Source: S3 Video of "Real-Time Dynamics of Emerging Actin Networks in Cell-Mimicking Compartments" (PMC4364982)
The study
The authors confine purified actin filaments in flat, cell-sized microfluidic chambers (0.5 µm high, 5–30 µm in diameter) that exchange molecules with a supply channel by diffusion only, without flow. They change the solution in the channel and film how the filaments respond to three kinds of added agent: magnesium ions, PEG polymers, or the actin-binding protein filamin. There are no cells.

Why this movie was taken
It is the filamin case, with long filaments (not shortened with gelsolin). Rabbit skeletal muscle actin (3 µM, about 1 in 11 molecules labelled with Atto488) is already polymerised in one circular chamber; turkey smooth muscle filamin dimers (0.1 per actin, 0.3 µM) are supplied from the channel. Single panel, greyscale epifluorescence, 100x objective; brightness reports labelled actin. Playback is 333x real time; the interval between frames is not given and no clock is printed. Scale bar 2 µm. The exact moment filamin enters is not marked.

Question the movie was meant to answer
Does the arrangement of the confined actin change after filamin is supplied, and if so how and where in the chamber?

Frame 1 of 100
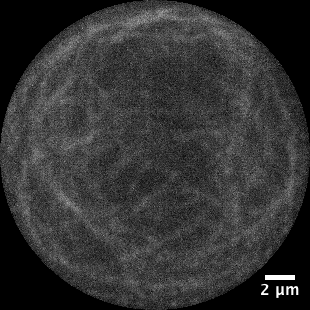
Long actin filaments are confined here in a disc about 20 µm wide and only 0.5 µm deep, so they can bend and slide in the plane but have almost no room to tilt out of it. Actin filaments are stiff, with a thermal persistence length of roughly 10 µm or more in other work, comparable to this chamber. Long ones therefore either cross the interior fairly straight or curve along the wall, where bending is gentlest. Filamin, a flexible dimer with an actin-binding site at each end of its V, will diffuse in from the channel. Depending on its ratio to actin, it is known to link filaments into loose, often wide-angled networks or into bundles. The experiment asks which arrangement follows at one dimer per ten actins, and where.

At present the actin looks spread out and weakly organised. Broad, faint bands follow the wall, most clearly along the top, and dim streaks a few micrometres long cross the interior over a diffuse haze, probably of fluctuating filaments that are not individually resolved. The centre is poorer in actin. One brighter straight streak at lower left may be several filaments lying side by side, but no compact bundles stand out. This fits little or no crosslinking, though filamin's arrival is unmarked.

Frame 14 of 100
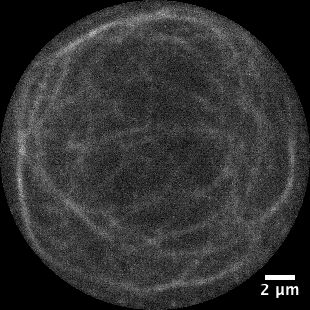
The actin is starting to gather from a diffuse, fluctuating population into discrete strands, mostly near the wall. Smooth, brighter arcs now run along the upper left, left, right and bottom of the chamber where there were broad, faint bands. Because every label sits on actin, a narrower, brighter line means more filaments side by side. Filamin has probably begun to arrive and to hold together filaments that meet while nearly parallel, which happens most often where the wall already aligns them. Chance overlap of long filaments could give similar arcs briefly, but the peripheral arcs become more distinct over the interval.

The strands are still mobile: the left-hand arc swings inward and back, and the inner strand at lower left stays in place but shifts and changes sharpness. In the left interior, thin strands meet at a small spot that persists while their angles change, possibly a flexible filamin junction. Much actin remains as haze, so any crosslinking is incomplete.

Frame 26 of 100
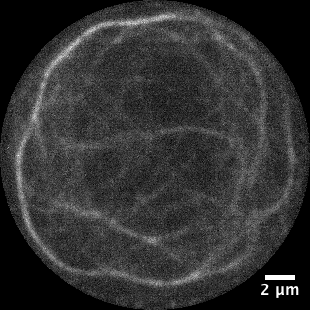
Filament gathering has gone from loose alignment to real bundling. The separate strands that fanned out along the upper left merge early in the interval into one bright cable, which now runs almost continuously from the top, down the left side and along the bottom. Filamin is probably zipping neighbouring filaments together, each link holding the next stretches close enough to be linked. The right side lags, and its inner strand sharpens only late.

The cable still undulates and in places dips inward, almost 2 µm from the wall at a left-hand kink where a faint branch splits off. With no motors present, thermal bending and uneven crosslinking are likelier causes than active pulling.

In the interior, a strand now bridges the chamber and persists. The bright spot where lower strands meet has stayed almost in place since frame 14 while its arms shifted, a stronger junction candidate than the left-hand spot, which now looks like part of the bridge. The remaining haze suggests that many filaments are still unbundled.

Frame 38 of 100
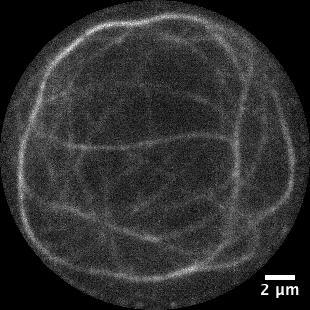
The crosslinked actin is now extending from a wall cable into a connected network, with the right side catching up. At frame 26 the bridge's right end curved downward beside a broad, separate right-hand strand. Over the interval these nearly parallel stretches come together and sharpen into one bundle, which lies well inside the wall and runs from the top cable to the bottom one. The bridge now meets it in a distinct T-shaped junction. Filamin is probably zipping the aligned stretches together while the rest of the bridge diverges, so bundling itself can create branch points.

The outer right-hand cable remains separate, enclosing an open mesh between itself and the new bundle. On the left, the cable keeps its inward dip, still about 1.8 µm from the wall, so its filaments are already held in a shape that thermal bending does not undo. The bridge and lower strand connect faintly to it. The lower bright spot persists but becomes more elongated, so it may be a short overlap of strands rather than a point junction. Thin strands and haze remain, so bundling is still incomplete.

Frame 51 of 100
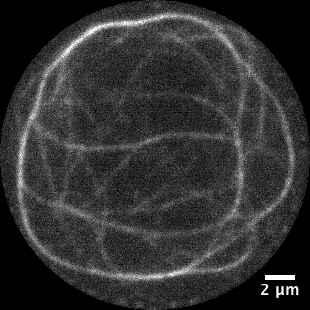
The crosslinked actin is now remodelling its connections while keeping most of its bundles. The inner right-hand bundle's lower end comes and goes between the bottom cable and the lower strand, and finishes turning smoothly into the lower strand with a weaker branch still running to the bottom. The lower strand had forked at the bright spot. Its upper arm strengthens while the arm toward the bottom cable fades, leaving a short stub, so the spot was probably a fork or overlap rather than a fixed point junction.

The wall cable, meanwhile, closes into a nearly continuous ring. At upper right, the top cable now continues into the outer right-hand cable, with the inner bundle as a branch; at lower right, a diagonal strand joins this outer cable to the bottom one. On the left, the bridge's link to the wall cable grows clearly stronger. Every cable also brightens by about a fifth in a single frame early in the interval, probably a change in focus, so these new courses are better evidence of remodelling than brightness alone.

Filamin bonds probably release and re-form, letting filaments switch partners and settle into gentler curves that cost less bending energy; fresh capture of loose filaments could contribute. The bridge and its T-junction hold, while thin strands still shift and haze remains.

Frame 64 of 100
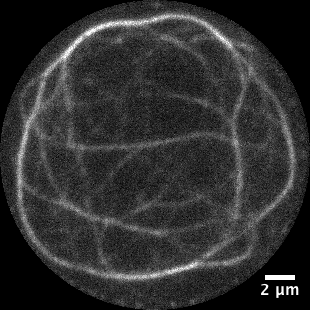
The crosslinked actin now keeps its main cables but goes on exchanging weaker connections. On the left, the bridge loses most of its faint link to the wall cable within the first few frames, while a strand descending from the upper-left cable sharpens and meets the bridge in a nearly right-angled corner. The wall cable's inward dip beside that link does not relax when the link weakens, so the link was probably not what held the cable in. At lower right, the smooth turn between the inner bundle and lower strand fades. The lower strand stays distinct up to a bend, with only faint arms beyond it, so that turn was not a settled end state as I suggested.

Filamin can hold both parallel and steeply crossing filaments, so bond turnover probably lets thin strands change partners while bundles with many links persist. Zipping also continues: where the diagonal strand joins the bottom cable, the fork advances by roughly half a micrometre.

The inner bundle keeps the bend, about 0.4 µm deep, that it already had where an upper arc joins it, and only shifts slightly toward the arc. A bend that stays this constant suggests linked filaments locked into shape, although a steady modest pull from the arc would look the same.

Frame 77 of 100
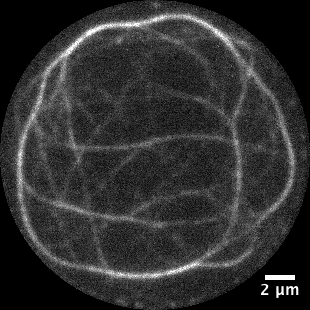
The network has largely kept its layout and is now rearranging mainly at its forks, as expected if heavily linked bundles persist while weaker contacts still turn over. At lower right, the stem rising from the bottom cable leads mostly into the inner bundle in some frames and mostly into the diagonal from the outer cable in others, changing several times in the second half of the movie's dozen frames here. The clear curve into the inner bundle at frame 77 is therefore one state of a flickering contact, not a lasting switch. Thin strands moving between attachments of similar cost could do this, with or without filamin bonds breaking.

The lower strand straightens, mostly late in the interval: its bend rises by about half a micrometre, and its upper arm now joins it at a distinct fork. Its junction with the left cable also sharpens. Zipping or a little tension from new links could do this, but slow thermal bending is not excluded.

The strand descending to the bridge now has a clearer short tail beyond it, where earlier frames showed only a faint one, so the corner may be a crossing of filaments held by filamin. The bridge and its T-junction persist, and haze remains.

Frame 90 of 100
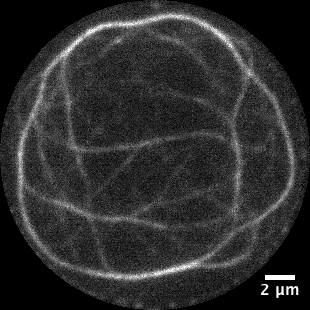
The network is now tying its interior together more tightly while its main cables hold, so late remodelling mostly involves thin strands. The short tail below the bridge's left corner strengthens and, in the last few frames, extends as a faint strand reaching the lower strand, nearly in line with the strand running on to the bottom cable. This supports my guess that the corner is a crossing, probably held by filamin. A second thin strand, which already slanted down from the bridge toward the same place, wavers but persists, and with the new strand it now encloses a triangular mesh. The thin strands above the bridge look sparser at frame 90, but they come and go from frame to frame, so this may be fluctuation rather than capture into bundles.

At lower right, the inner bundle loses its smooth turn into the bottom cable at once, and the diagonal from the outer cable is the stronger course for the rest of the interval, although faint contacts with the inner bundle still flicker. One of several similarly favourable connections may be gaining links. The bridge's right end finishes more hooked and fainter at the T-junction, so even that contact may be flexible.

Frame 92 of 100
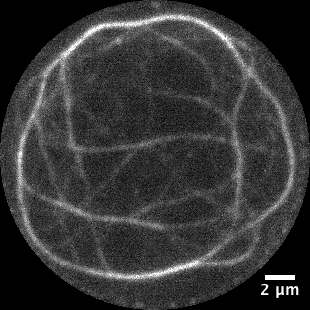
The network keeps its layout over this short interval. The ring, the inner bundle, the bridge and the lower-right diagonal all hold their courses, while thin strands between them keep bending. Bundles, haze and even the empty margin along the wall brighten together, so this is probably a change in imaging and not new bundling. The contrast between steady cables and moving strands fits bundles stiffened by many filaments and filamin links, beside strands of few filaments that still fluctuate thermally between their attachments. The arc above the bridge changes its curvature and returns partway, and the slanting side of the triangular mesh bows and then partly straightens, with its lower end and the neighbouring tail remaining faint.

The clearest change is at the T-junction, where the bridge's right end loses its hook and again runs almost straight into the inner bundle. The hook I noted at frame 90 was therefore probably a passing bend, not a weakening contact. Filamin's flexible hinge could allow such pivoting while keeping the strands linked, although brief release and rebinding would look the same here.

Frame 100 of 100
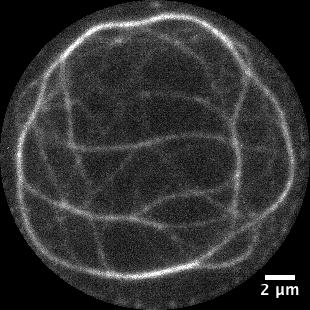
The network has largely settled, and only its thin connections still change visibly. At lower right, the upper arm of the lower strand bows from a nearly straight, peaked course into a smoother arch. Its link to the inner bundle becomes a clear curve early in the interval and holds to the end, while a fainter branch still runs to the bundle's lower end. Thermal bending can explain the bowing; filamin capturing more filaments probably made the link. The overall brightening seen at frame 92 does not account for it, because the nearby bridge gained little contrast.

The ring, bridge, T-junction and lower-right fork stay in place, and successive frames now resemble each other more closely than at any earlier stage, so zipping has slowed or stalled here, probably because further merging would cost too much bending. The actin that began as haze and loose bands is now a bundled ring near the wall, joined to branched strands around open meshes. This fits filamin's ability to hold both parallel and crossing filaments, though the movie alone cannot prove its role. The remaining haze suggests that some filaments are still unbundled.

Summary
Long actin filaments in a flat, motor-free chamber can bend, meet and be linked by filamin diffusing in from the channel. Times are frame numbers, since the frame interval is not given. At frame 1 the actin is mostly haze, with broad bands along the wall and a few faint interior streaks. By frame 14 it gathers into arcs, and by frame 26 a bright cable runs along the top, left and bottom while a bridge spans the interior. Filaments aligned by the wall probably meet nearly parallel there and are zipped together first.

By frame 38 an inner right-hand bundle joins the bridge at a T-junction, and by frame 51 the wall cable is an almost complete ring. From then on, heavily bundled cables persist while thin strands and forks change partners or flicker, probably through thermal bending and filamin unbinding and rebinding. Motion falls steadily: the similarity of neighbouring frames (1 = identical pattern) rises from about 0.6 to 0.77 by frame 19, 0.9 by frame 49 and 0.96 at the end. By frame 100 the layout is nearly stable, probably because further merging would cost too much bending. Some haze remains. Two brightness steps, after frames 40 and 90, affect the whole field or all cables at once and are probably imaging changes.

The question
Yes, the arrangement changes: diffuse, weakly aligned actin becomes a bundled ring near the wall, joined to branched strands around open meshes. Bundling is earliest and strongest at the periphery (frames 14–26). Interior connections follow (frames 38–51), the ring and main cables hold from frame 64 to 100, and the thin strands keep moving.

The movie answers "how" and "where" clearly, but "because of filamin" only partly. Filamin's entry is unmarked and it carries no label, and this movie includes no filamin-free control, so frame 1 cannot be taken as a verified pre-filamin state. Two comparisons help. One dimer per ten actins is far above the bundling threshold of about 1:200 reported for filamin (PMC2635933), so bundles are expected. In the paper's PEG movie, at the same playback speed, actin stays in broad wall-following bands for about 40 frames, then becomes straight, sharply cornered bundles within a few frames; the magnesium movie also ends in straight, angular bundles. The gradual growth of smoothly curved cables is therefore not the common outcome of bundling in these chambers.

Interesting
1. Most of the ring lies about 0.6–1.9 µm inside the wall and keeps its dents, shifting by only about 0.1–0.2 µm from frame 26 to 100 except at lower right, where its course forks. The left dip stays 1.8 µm deep even after the bridge's link beside it weakens. In the paper's filamin-removal movie, a ring with only two interior bundles keeps a 2.6 µm average gap and does not spring outward. Crosslinks locking the shape therefore look likelier than interior strands holding it in, though that is another chamber and filamin may not have fully left. Cutting the interior strands with a laser would test this.

2. The inner bundle has a bend about 0.4 µm deep where an arc joins it, present from about frame 38–40 and unchanged afterwards. It may be a locked shape or a steady pull. Passive crosslinkers can pull: anillin slides filaments to increase their overlap (PMC8319318), but nothing here shows filamin doing so (low confidence). Measuring recoil after cutting the arc would separate these.

3. The contacts at the inner bundle's lower end swapped several times between frames 64 and 77, while nearby thick cables held. Contact lifetime may rise with link number (moderate confidence, one site). Labelled filamin, photobleaching recovery and a range of filamin doses would test this; focus drift should be excluded with image stacks.

